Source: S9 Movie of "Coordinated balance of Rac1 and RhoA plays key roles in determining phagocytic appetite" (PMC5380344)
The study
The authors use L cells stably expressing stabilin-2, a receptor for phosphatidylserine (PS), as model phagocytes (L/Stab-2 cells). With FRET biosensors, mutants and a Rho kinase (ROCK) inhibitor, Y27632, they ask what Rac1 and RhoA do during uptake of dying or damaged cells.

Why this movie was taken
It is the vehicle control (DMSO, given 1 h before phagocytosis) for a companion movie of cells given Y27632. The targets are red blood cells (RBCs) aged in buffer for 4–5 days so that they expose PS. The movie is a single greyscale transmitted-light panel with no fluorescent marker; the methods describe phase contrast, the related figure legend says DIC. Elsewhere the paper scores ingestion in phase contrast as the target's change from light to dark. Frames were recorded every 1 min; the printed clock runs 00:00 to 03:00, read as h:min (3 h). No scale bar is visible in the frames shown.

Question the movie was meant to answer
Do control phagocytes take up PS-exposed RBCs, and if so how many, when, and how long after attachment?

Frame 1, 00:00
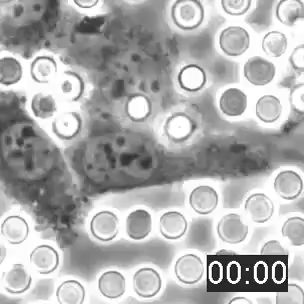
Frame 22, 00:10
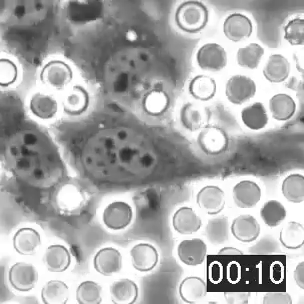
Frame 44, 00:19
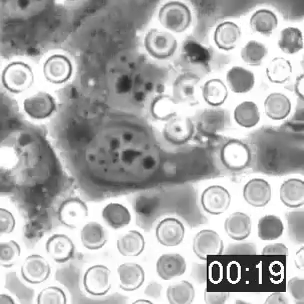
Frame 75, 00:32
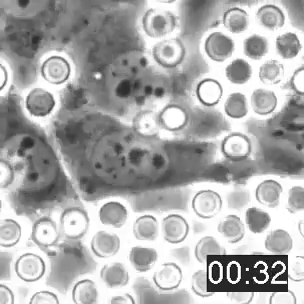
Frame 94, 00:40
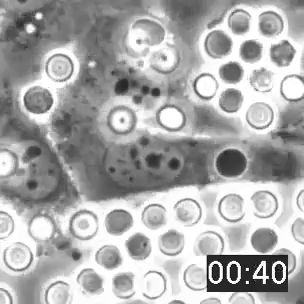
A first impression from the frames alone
A smooth, taut margin ignores nearby targets for about 75 min, then feeds after it turns into a ruffling lamella. From 00:00 to about 01:14 the central cell's lower edge is smooth, straight to slightly concave, and eats none of the many RBCs lying close below it. The cell's first two meals enter elsewhere, from its process and from the gap beside the upper cell. At 01:17–01:20 ruffles appear on this edge, and one RBC there is brightened, stretched and dark by 01:29. Another is drawn in near a later ruffle and eaten at 02:45. A smooth concave edge is typical of a contractile actomyosin arc. Inference: local RhoA/ROCK tension may make stretches of margin unable to feed, so that uptake begins where the edge switches to Rac1-type protrusion. This would be a spatial version of ROCK restraint, visible without a label.

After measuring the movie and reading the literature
Red cells touched the edge before it ruffled
One edge of a cell surrounded by damaged red blood cells ate none of them for 75 minutes and then two, but in both cases the red cell reached the edge before the ruffle there was seen, and the edge had also ruffled earlier without eating, so one movie does not show that smooth edges refuse food.

The tests that would decide this claim are missing or undecided. Scoring uptake per neighbouring red cell on the smooth and the changed edge gives 0 against 2 events, compatible with one rate (P = 0.24 by time, 0.34 by neighbours). Rho, Rac1 or myosin activity was not imaged in this movie, and none of three other movies opened offers a matched edge.

What is seen concerns one cell and one border. From about 00:20 to 01:14 the border is a smooth line; after 01:15 it becomes irregular and stays so. It takes in nothing for 75 min, then one red cell by 01:29 and another, farther right, by about 02:46.

Three things count against 'smooth edges refuse, ruffling edges feed'. The border had already ruffled at about 00:04-00:19 without eating. Before 01:15 most neighbours lay short of contact: median gap 9.4 px against a radius of 13 px, with halo limiting the measure. And in 2 of 2 meals the red cell was at the edge before the ruffle was visible. The first touched at 01:15, with clear ruffles at 01:19-01:22. The second lay against the margin at 02:04-02:11, a ruffle rose beside it at 02:12-02:15, and it was lifted over the cell at 02:16. After the switch, many red cells beside the edge were left.

The second event also speaks for the first reader: contact alone did not capture that cell for about 8 min, and capture followed the ruffle. It speaks against my earlier idea that firm attachment sets the pace, as does a red cell held at the upper boundary for about 30 min and then eaten without an obvious ruffle.

The best reading is ordinary uptake in which protrusion arises beside a target already there and helps to capture or enclose it. That contact causes the ruffle is untested; with one image a minute and two events the order is only suggestive. It agrees with the source: PS liposomes evoke Rac1 activity and lamellipodia, and its discussion credits Nagata with a lamellipodial 'portal'. RhoA is also active in protruding fibroblast edges, so a smooth edge cannot simply be read as a RhoA edge.

Fig 4A shows this field and plots both meals, at about 87 and 164 min, without discussing the edge; S3 Fig gives fixed counts only. What is left as new is a single timeline. A useful test would be faster imaging with a membrane label, scoring true contacts on smooth and ruffling edges with and without Y27632.

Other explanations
1. Smooth contractile margin is refractory. For: 0 uptakes in 75 min, abrupt lasting switch, and an RBC against a margin for about 8 min captured only when a ruffle arose. Against: few real contacts before 01:15, an early ruffle without a meal, 0 v 2 fits one rate; tension and Rho activity not imaged. About 0.12.
2. Uptake prefers lamellipodia (Rac1 'portal') without active refusal elsewhere. For: ruffle beside the target in both lower-margin meals before enclosure; idea cited by the source. Against: no obvious ruffle at the boundary meal of about 01:02; many RBCs left at the ruffled edge. Overlaps with the best reading. About 0.25.
3. Chance spacing of rare events. For: about five meals in 3 h over the whole cell; P values above. About 0.12 as the whole story.
4. Imaging artefact producing the switch. Against: unique images only, large lasting change. Below 0.02; halo does limit the contact measure.

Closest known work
Nearest opened: PMC5380344 (source). Same cells, targets and field; Rac1 in lamellipodia, ROCK restraint of uptake, and, citing Nagata et al. (ref 14), apoptotic cells usually engulfed at lamellipodia. Left as new: only the one edge's timeline (smooth, target arrives, ruffle, meal), which the paper does not describe. The Nagata paper could not be opened and is known only through the source.
PMC4766498 (opened by passages): Y-27632 makes fibroblast edges protrude by lowering contractility; RhoA is also active in protrusion and ruffling. No phagocytosis; it weakens a simple 'RhoA edge v Rac1 edge' reading.
PMC8394172 (abstract opening only): RhoA/ROCK inhibition restores uptake in RPE lacking MerTK; not a spatial margin effect.
PMC7948798 (abstract opening only): real-time RBC uptake by macrophages; ruffles and cups discussed, other receptors.

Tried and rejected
Loose circle detection gave false contacts; rim-verified circles used instead, which miss real RBCs. Edge roughness alone is unsafe at u75-76. 'Quiet from 00:00' rejected. My own first explanation, that firm attachment is the limiting step, was dropped for the whole cell after seeing an RBC held for about 30 min at the upper boundary before being eaten, and one in contact for about 8 min before capture. S10: straight borders persist under Y27632, but mostly between cells and with few RBCs, so weak. S7 shows Rac1 FRET in peripheral ruffles and S8 an RBC darkening over the cell body; neither tests smooth margins. Literature searches found no closer match.

